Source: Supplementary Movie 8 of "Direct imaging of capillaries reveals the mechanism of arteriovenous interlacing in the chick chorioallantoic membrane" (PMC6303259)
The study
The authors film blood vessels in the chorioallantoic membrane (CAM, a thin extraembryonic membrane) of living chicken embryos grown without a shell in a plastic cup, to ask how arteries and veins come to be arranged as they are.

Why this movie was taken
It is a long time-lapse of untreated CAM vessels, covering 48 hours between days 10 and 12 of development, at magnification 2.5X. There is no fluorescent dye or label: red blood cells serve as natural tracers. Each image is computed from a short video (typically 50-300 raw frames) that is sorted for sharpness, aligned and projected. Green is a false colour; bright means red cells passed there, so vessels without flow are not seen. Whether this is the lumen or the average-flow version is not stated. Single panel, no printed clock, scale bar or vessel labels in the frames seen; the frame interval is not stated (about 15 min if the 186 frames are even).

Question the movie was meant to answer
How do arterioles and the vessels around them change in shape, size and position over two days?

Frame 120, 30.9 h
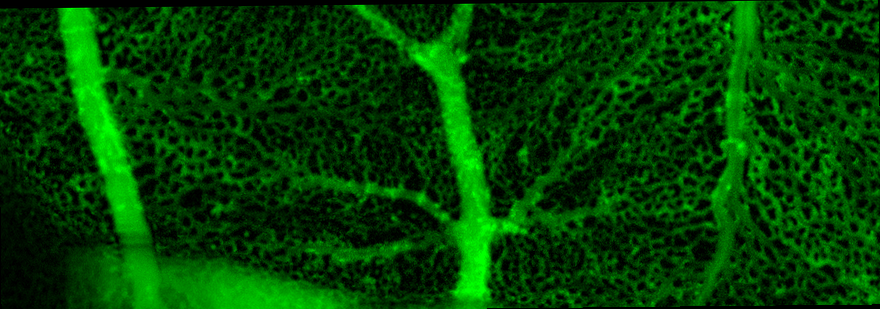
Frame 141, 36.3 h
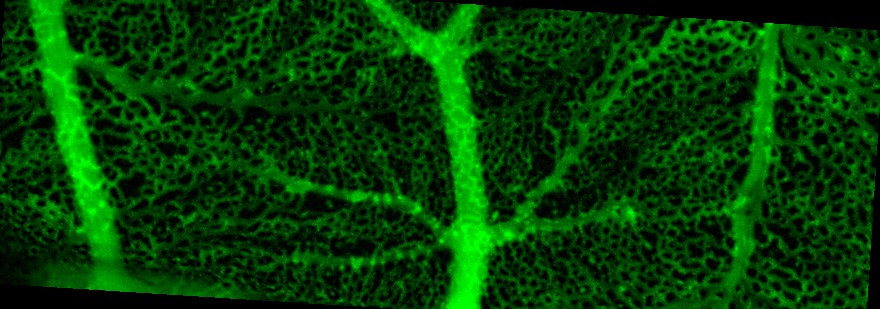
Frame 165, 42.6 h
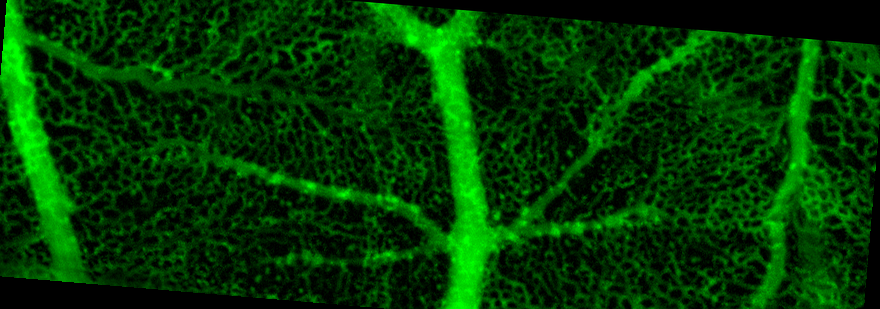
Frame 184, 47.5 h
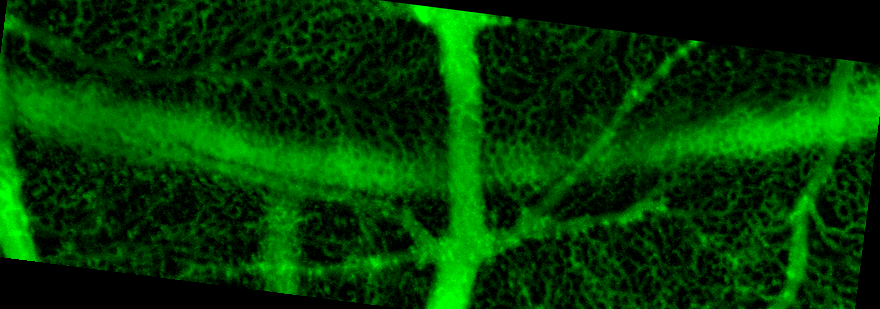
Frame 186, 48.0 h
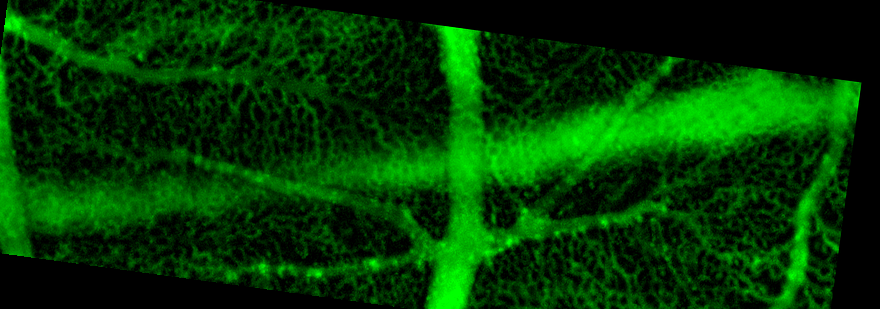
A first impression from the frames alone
The narrowing front also travels along the branch facing the slender vessel, so outward conversion is not unique to one branch. Seen: from about 36 to 41 h this branch has a narrow beaded inner part that steps into a wider, flatter, lacy outer part. By about 44 to 46 h the formerly wide stretch is a narrow tube with discrete beads, and at 48.0 h it is narrow and continuous beyond the deep band. This corrects my summary, which credited only the branch facing the opposing vessel with clear smoothing. Established: the authors describe arterioles in this movie whose inner part has left the ectoderm while the outer part is still attached. Inference: a conversion front (fusion plus detachment) moves root to tip in at least two sister branches, some hours apart, so a vessel gets narrower as it matures. A front obeying a local rule, such as tension or shear, would explain the common direction.

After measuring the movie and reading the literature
Small arteries narrow as they leave the surface
In the chick egg membrane, wide outer stretches of young small arteries become narrower beaded tubes, and in one of two branches followed in detail the change moved outward past landmarks on the vessel; the authors had already described this narrowing as the vessel peeling off the surface layer.

Young arterioles in the chick chorioallantoic membrane begin as preferred paths through a capillary mesh. The first reader saw one side branch of the central twig go from wide and lacy to narrow and beaded, and inferred a front running root to tip in at least two sister branches.

The change in the named branch is real. I straightened the upper left and upper right branches over frames 120-186 and followed points on the vessel, because the tissue stretches. On the left, two outer sites fell by 24% and 34% while inner stretches did not narrow; softening the sharper early frames made no difference. Stretch explains perhaps a third to a half of the step's travel; for the rest, the step passes successive points on the vessel. Progress is uneven: one point between the two sites shows no usable fall and another narrows only at the end.

The generalisation is weaker. A narrowing stretch appears in 3 of 4 flank branches; the lower right did not change. Root-to-tip order holds in 1 of 2 tracked branches. In the upper right branch the root narrowed, the outer part did not clearly narrow, and the middle stayed lacy longest and measured wider at the end. A neighbouring vein did not narrow.

In Movie 4, 3 of 3 arterioles end narrower near the tip, one only slightly and after first widening; a clear root-first order is seen in 1 of 3. One Movie 1 branch goes from lacy to slim, with noisy widths. Movie 5 was only viewed.

The cause is not tested here. There is no depth, so detachment is inferred, and nothing bears on tension or shear. The best account is the authors' own: the flat tip segment rounds up as it peels off the ectoderm, and its side branches turn into the vertical chimneys seen as beads. They report a 15-30% width difference, name this movie for the transition, and state narrowing at delamination in the caption of Movie 1 and delamination in that of Movie 8. A later study of the same membrane describes mesh merging, but for a venule and with rising diameter.

What is added is small: the time course of width at followed points in one branch, and evidence that sister branches do not all follow the same order. The observation about the named branch stands; the common-front reading does not, and the phenomenon is already in the paper.

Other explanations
1. Blur or display change. Against: late frames are softer yet the vessel is narrower; blurring changes nothing; inner stretches and the vein do not narrow. Under 3%. 
2. Stretch alone carrying a fixed step outward (the reader's refuter). For: the branch lengthens, points 100-160 going from 51 to 65 px apart. Against: the edge crosses successive vessel points, and, with weaker tracking, islands. It accounts for roughly a third to a half of the travel. Under 5% as sole cause. 
3. Tube thinning by axial stretch or wall contraction. For: lengthening happens in the same hours; 27% lengthening at constant volume would thin by about 11%. Against: the falls are larger, and inner tube that also lengthens does not thin. About 10%. 
4. Loss of flow in side strands (pruning), since unperfused vessels are invisible. For: lacy strands vanish beside the channel. Against: point 235 lies in one broad channel before narrowing. About 10% as main cause; likely a contributor. Not separable here without flow data.

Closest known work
PMC6303259 (source; opened) is nearest: same movie, same flat-wide and round-narrow segments, narrowing at delamination, beads from former side branches. It gives static ratios and captions. Left as new: only the time course at followed points in one branch, and the uneven order among sister branches. 
PMC8669669 (coalescent angiogenesis; opened by passages): same membrane, capillaries merge into one vessel, early phases distal and late proximal. It differs: a venule is followed, and diameter rises through every phase, with no narrowing step. 
PMC7762154 (CAM review): seen in a search, not opened.

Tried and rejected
Fixed-position width maps alone (stretch confounds them). Blurred or overlapped frames 133, 155, 159, 168, 169, 174, 176, 177, 181, 182, 184, 185 were left out of tracking. Tracks at the outer end before about frame 150 run into the trace edge; the 'up' island tracks merge near 165-180 px; neither was relied on. A front speed for the right branch was dropped because its order is not monotonic. My first claim that narrowing ran root to tip in sister branches was withdrawn after the counts. Lower flank branches and the other two Movie 4 arterioles were added; they are compared by thirds of a path, not by followed points.

